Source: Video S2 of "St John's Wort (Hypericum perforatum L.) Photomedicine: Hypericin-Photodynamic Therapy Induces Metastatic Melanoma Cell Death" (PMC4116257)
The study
The authors load cultured human melanoma cells with hypericin, a red-fluorescent photosensitizer that produces reactive oxygen species when lit, and examine where it goes in the cell and how cells and organelles respond to light activation.

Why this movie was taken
It is the control without hypericin. Live 501mel (unpigmented metastatic melanoma) cells, transiently expressing OTC-GFP (green, mitochondrial matrix), were given vehicle for 4 h; Hoechst (blue) marks nuclei. Confocal time-lapse, 63x oil lens. Four panels: green top left, transmitted light top right, blue bottom left, merge bottom right. The red outline is the region exposed to 561 nm laser light (50 iterations), set after scan 25 of 50. Printed clock 0.00 to 7.85 min, about 9.6 s per frame (the methods state 2 s intervals, which does not match). Scale bar 20 µm.

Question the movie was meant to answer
What do the mitochondria look like over time, inside and outside the outlined region, before and after the light exposure, in a cell without the photosensitizer?

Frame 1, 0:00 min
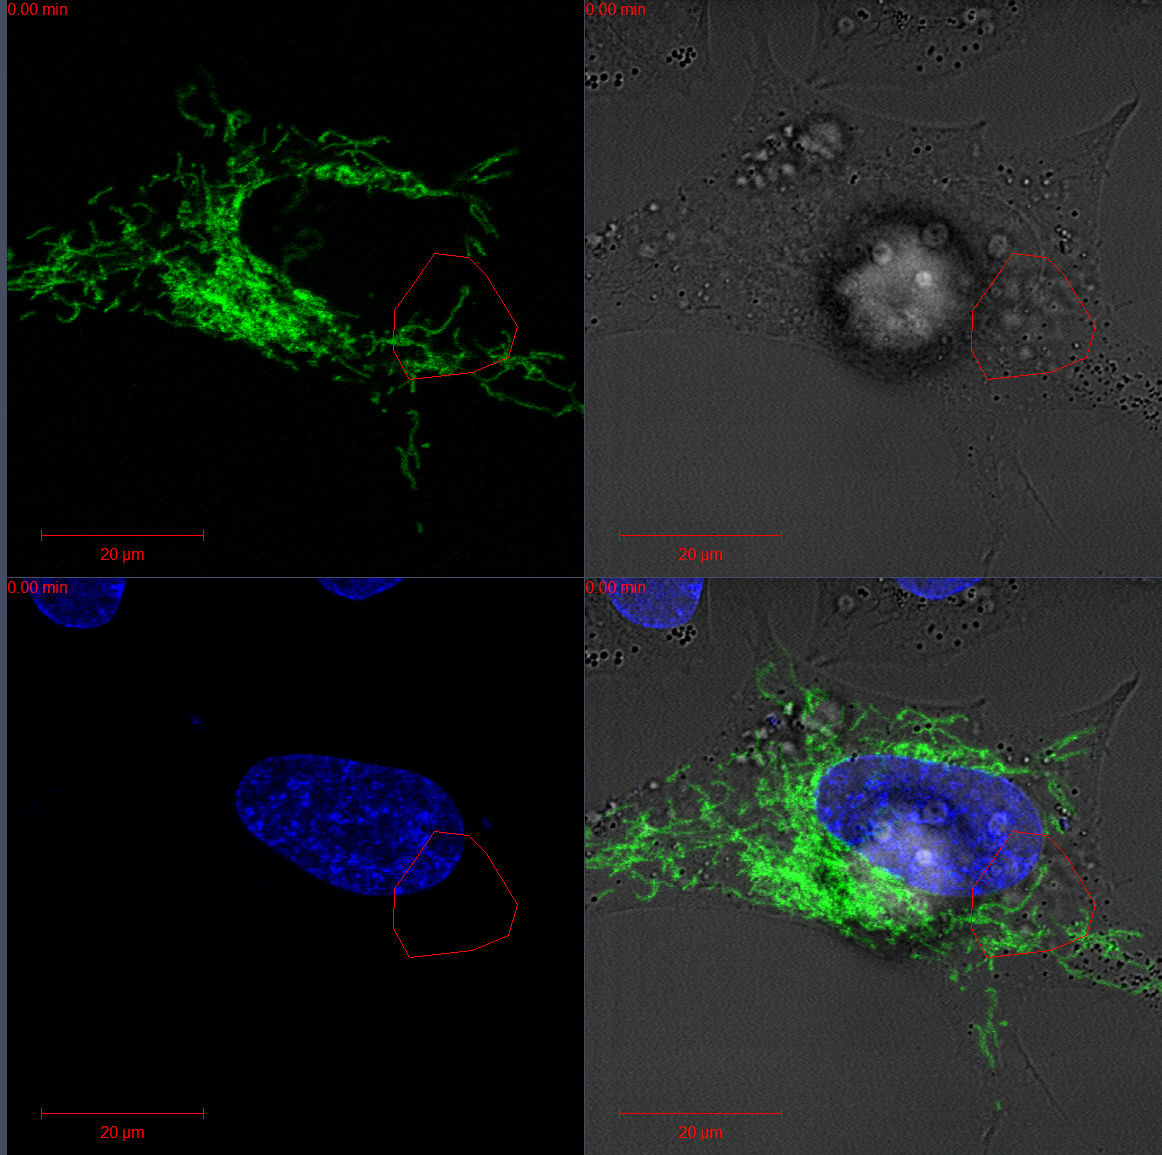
This melanoma cell keeps its mitochondria as a branching network that makes ATP and is continually remodelled by fusion, fission and transport along microtubules. The OTC targeting sequence carries GFP through the import machinery into the matrix. Import needs a membrane potential, but protein already inside can remain after the potential falls, so the marker reports mitochondrial shape and matrix retention more directly than moment-to-moment energization. In the study, lit hypericin generates reactive oxygen species that could damage organelles. Here there is no hypericin, so the test is whether 561 nm light alone disturbs the mitochondria, with those outside the outline as an internal comparison.

No targeted exposure has happened yet, and the network looks healthy: long, thin, often curved tubules crowd beside the nucleus and spread into the cell's processes, with no widespread swelling or breakup into spheres. The outlined region holds several such tubules and the edge of the nucleus, giving a clear baseline. The Hoechst-stained nucleus is smooth and oval, without the condensed chromatin of a dying cell. Neighbouring nuclei lack surrounding OTC-GFP, as expected from transient transfection. The dark cytoplasmic granules are probably lipid droplets or other vesicles, since this line is unpigmented.

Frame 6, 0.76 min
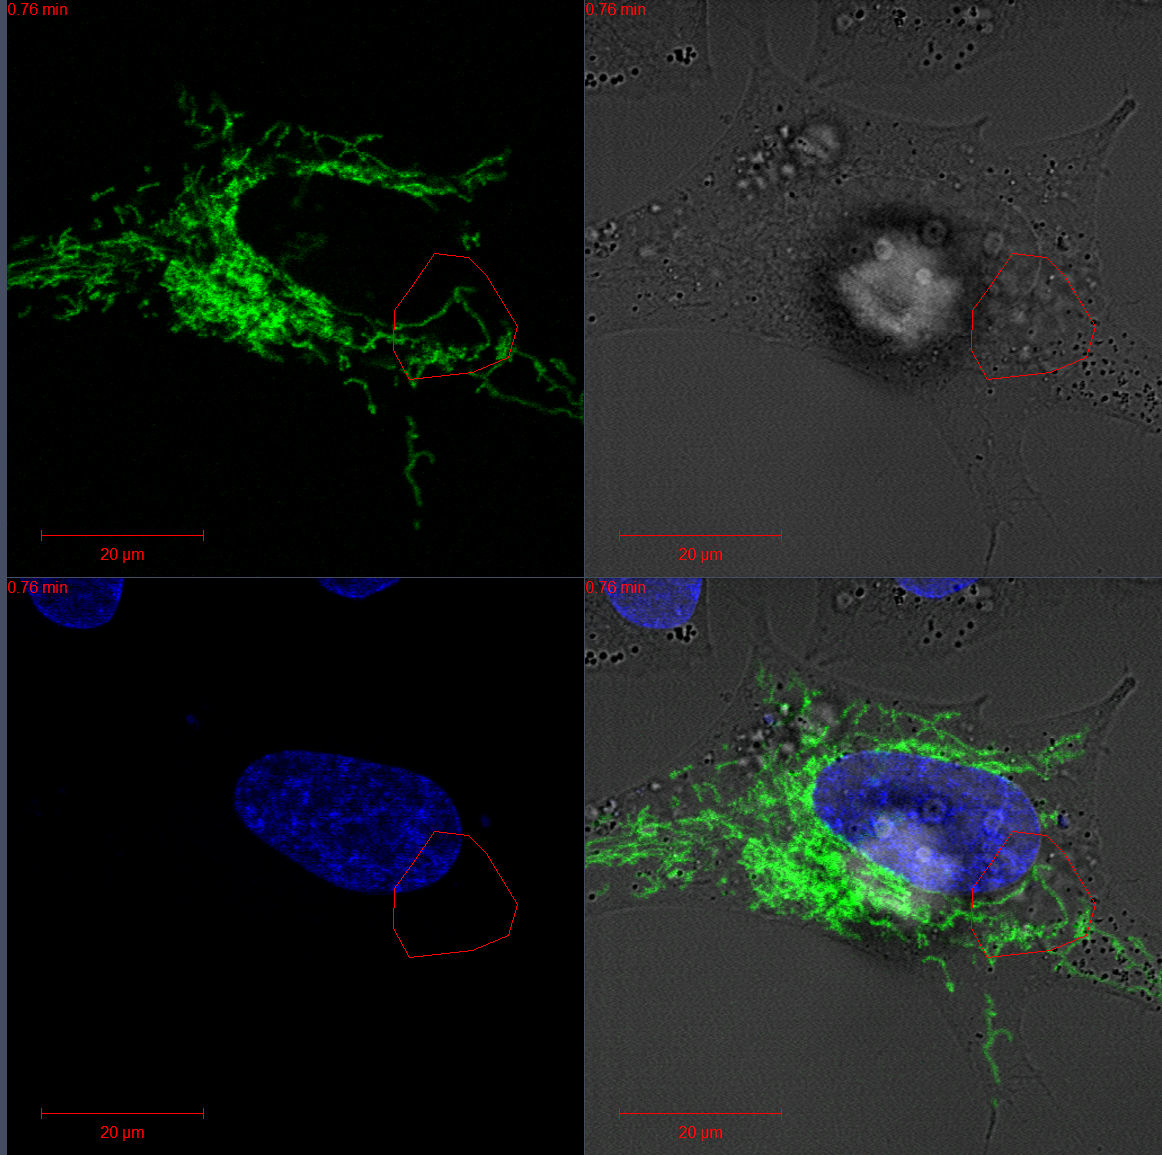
The unexposed cell keeps remodelling its mitochondria, and less than a minute is enough to rearrange individual tubules while the overall network holds its form. Inside the outline, the tubule that rose toward the nuclear edge now belongs to an arch. Its second limb appears at 0.61 min as a tubule about 3 µm long rising from the far-side cluster, and by 0.76 it meets the first tubule. Motor-driven extension along a microtubule could do this within seconds, but a confocal slice cannot separate fusion from tubules crossing or moving into focus. On the far side of the cell body, a short tubule now reaches into the thin cytoplasm, probably also carried by microtubule motors. Beside the far end of the nucleus, the elongated tubules have given way to shorter pieces, through fission, movement or loss from the focal plane.

These changes occur both inside and outside the outline before the 561 nm exposure, so they set the background motion against which any light effect must be judged. The matrix marker remains confined to tubules, without general swelling or fragmentation, and the nucleus keeps its smooth outline.

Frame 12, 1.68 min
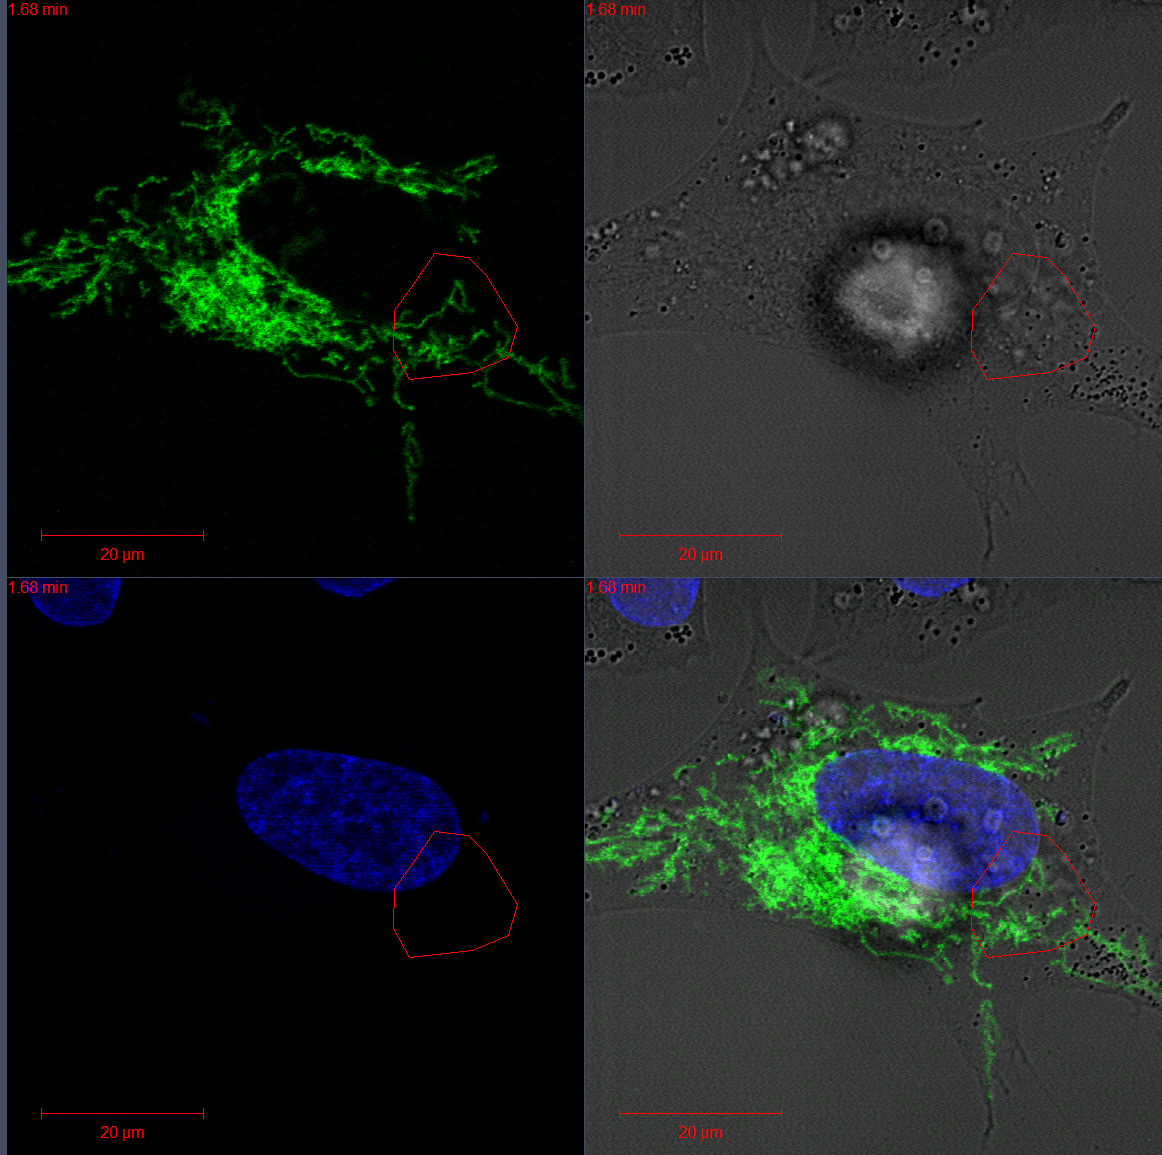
The cell is still remodelling its mitochondria before the 561 nm exposure, and single tubules can be followed as they break apart and rejoin. Inside the outline, the arch has come apart and been rebuilt smaller: its far limb parted from the apex at 0.91 min, broke across its middle at 1.07 and reached the apex again by 1.37, so the nuclear-side limb now ends in a narrow loop. Fission followed by fusion could explain this; so could tubules sliding in and out of the slice. A vanished limb here is therefore not by itself evidence of damage.

In the slender process, the mitochondrion has swung its side branch in alongside its shaft, and the two have enclosed a narrow loop since 1.37. Motors pulling on the branch tip would probably do this within seconds. A tubule from the base of the outline now reaches down toward this mitochondrion but stops short, so they have not visibly fused. Another long tubule now runs along the margin of the cell body. The network remains tubular, and the nucleus is unchanged.

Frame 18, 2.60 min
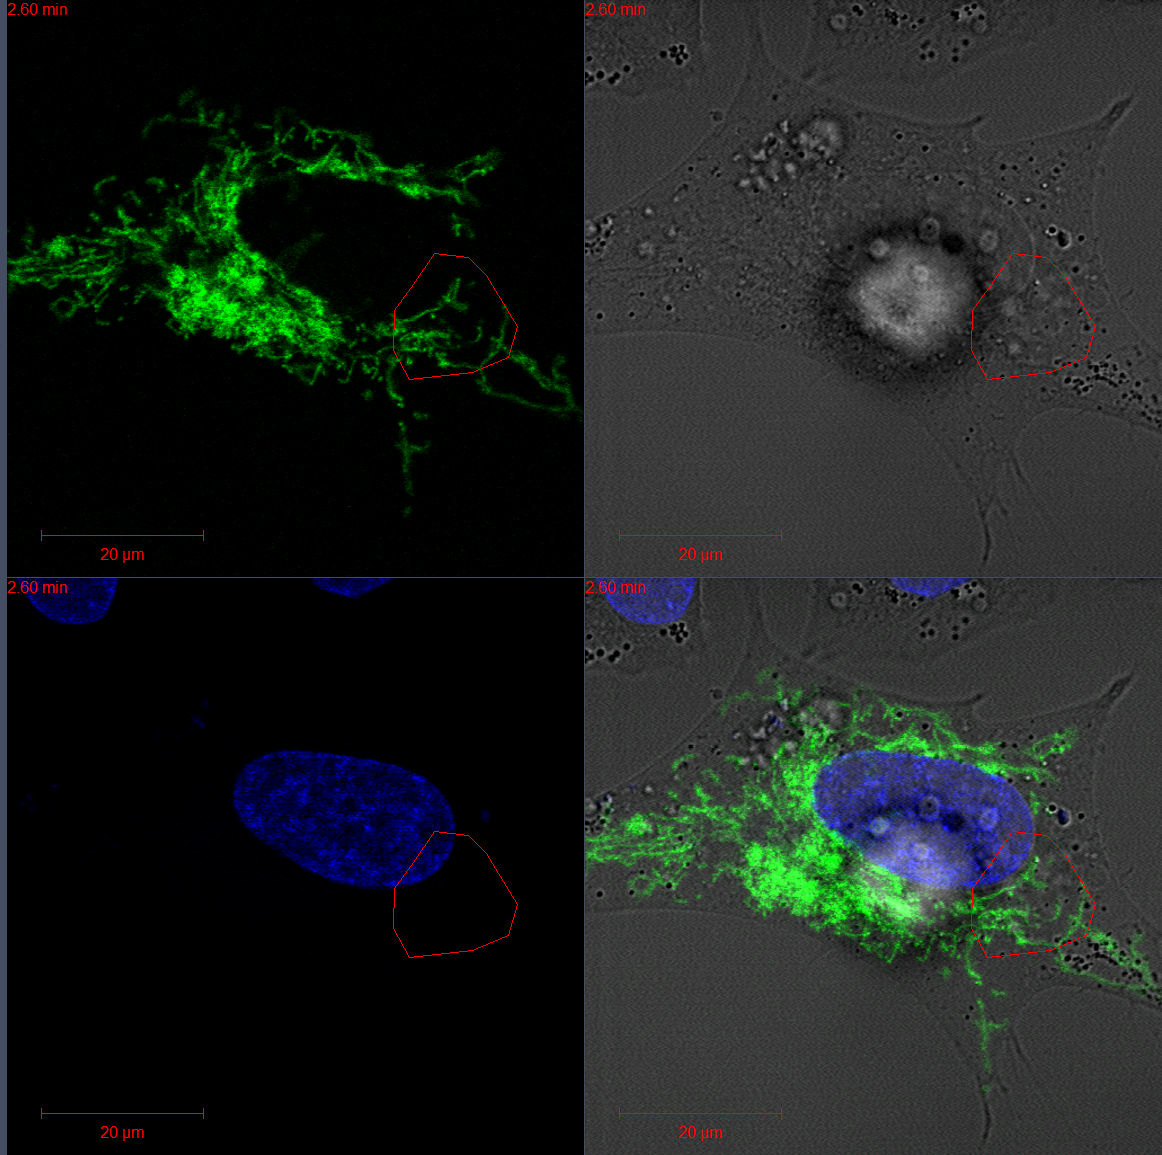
The cell has brought two mitochondria together and apart in the slender process before the 561 nm exposure. At 2.30 min the tubule descending from the cell body almost ran into the mitochondrion there; by 2.45 the link had broken, and at 2.60 a gap of about 2 µm separates them, with a small detached fragment beside it. Brief fusion followed by fission, the "kiss and run" described in HeLa cells and mouse fibroblasts (PMC3359327), could produce this, but so could tubules that merely touched or overlapped in the slice. The side branch that had lain along the shaft has swung out again, so that loop was a passing arrangement.

Inside the outline, the looped limb has become a forked tubule beside the nucleus, and another tubule now runs along the far side. The matrix signal there has thinned while it has risen slightly on the nuclear side, so the region's mitochondria are being redistributed. The long tubule along the cell-body margin has given way to short pieces, and the crowded mitochondria next to the nucleus look more clumped. A focus shift may contribute, since the nuclear section is also slightly smaller. There is no general swelling, and the nucleus stays smooth.

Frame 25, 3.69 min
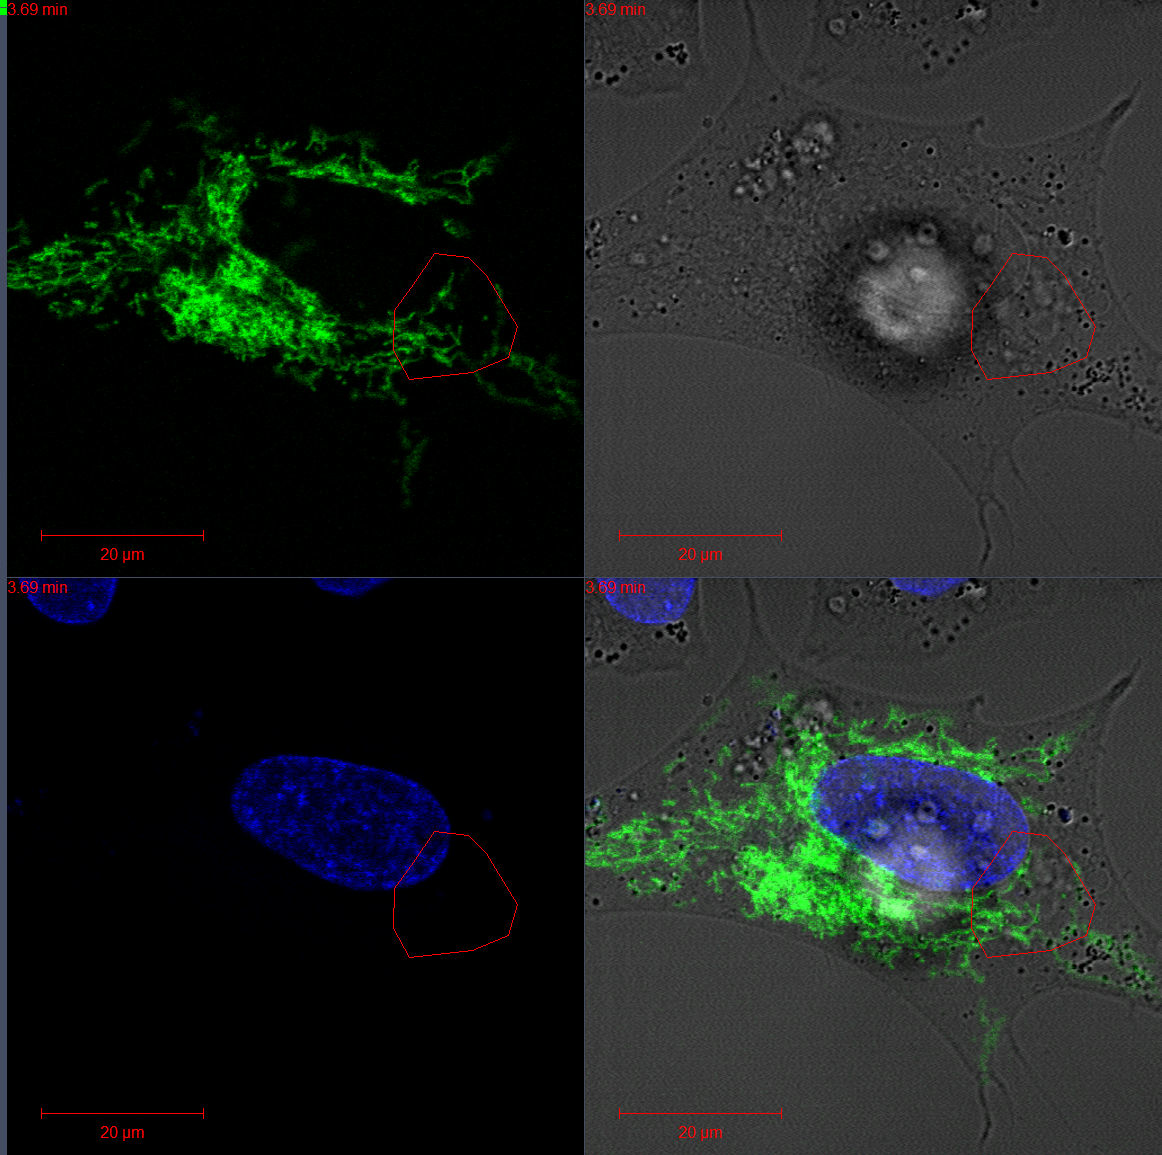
The cell reaches the end of its baseline still remodelling its mitochondria: this appears to be the last scan before the 561 nm exposure, so these changes cannot be blamed on that light. In the slender process, the descending tubule has kept its tip about 2 µm from the mitochondrion there, so the brief contact has not been renewed. The mitochondrion's side branch has swung from a right angle to a narrow fork and now lies nearly parallel to the shaft, while the whole organelle has become fainter and blurred.

Inside the outline, the tubule beside the nucleus has thinned but persists, the far-side tubule is now faint, broken pieces, and the larger cluster is compact and branching. Mitochondria in the neighbouring process also fade, and the nuclear section is about 9% smaller than at the start. An imaging plane that now cuts higher through the cell would explain all three together, though thinning or withdrawal of the processes could add to it. Beside the nucleus the network stays dense and tubular, without general swelling, and the nucleus remains smooth. Broken or dim tubules in thin cytoplasm are therefore part of the baseline.

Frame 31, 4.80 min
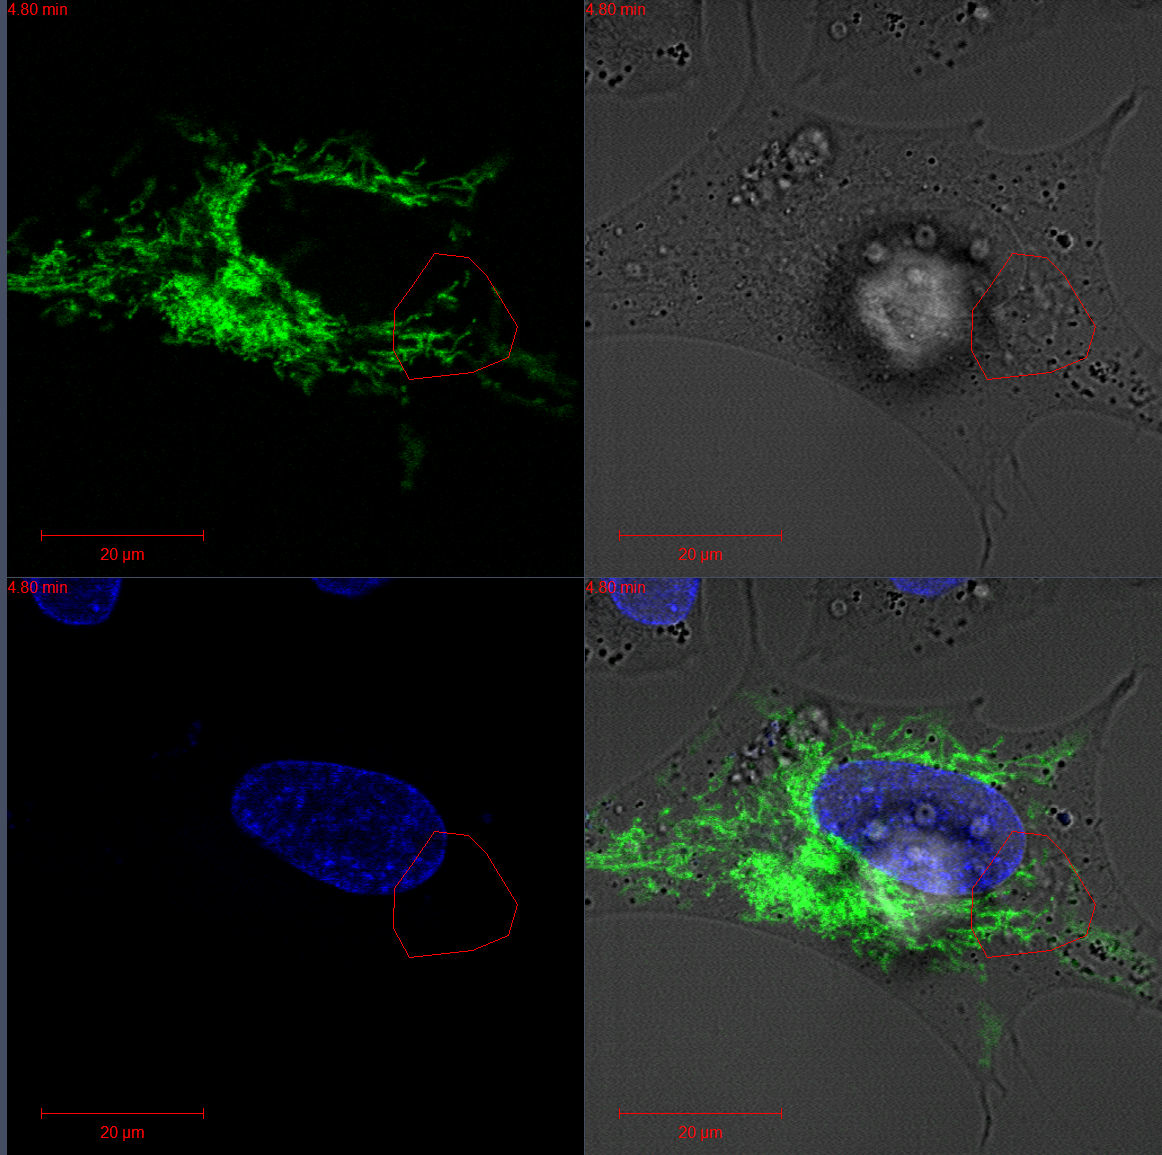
The cell has now most likely received the 561 nm exposure, and its mitochondria keep their tubular form. The last baseline scan carries an event mark, and the printed clock then steps about 20 s instead of about 9 s, leaving room for the illumination. Inside the outline, OTC-GFP stays in slender tubules that still extend outward from the cell body, without a step down in signal, and the forked tubule beside the nucleus has become a short, separate piece. They do not round up, swell or release the marker into the cytosol in the minute or so afterward. In the companion movie with hypericin, exposed tubules become rounded bodies within about 45 s, so this comparison can reveal injury.

Without hypericin, this unpigmented cell probably absorbs too little 561 nm light to make damaging amounts of reactive oxygen species, though the marker would miss milder oxidation or depolarization. The far-side fragments and the unexposed mitochondria in the thin processes remain faint and blurred, continuing the earlier trend. The cell edge facing its neighbours has pulled in by about 1 µm; this withdrawal was just starting before the exposure, so the light need not have caused it. The nucleus remains smooth and uncondensed.

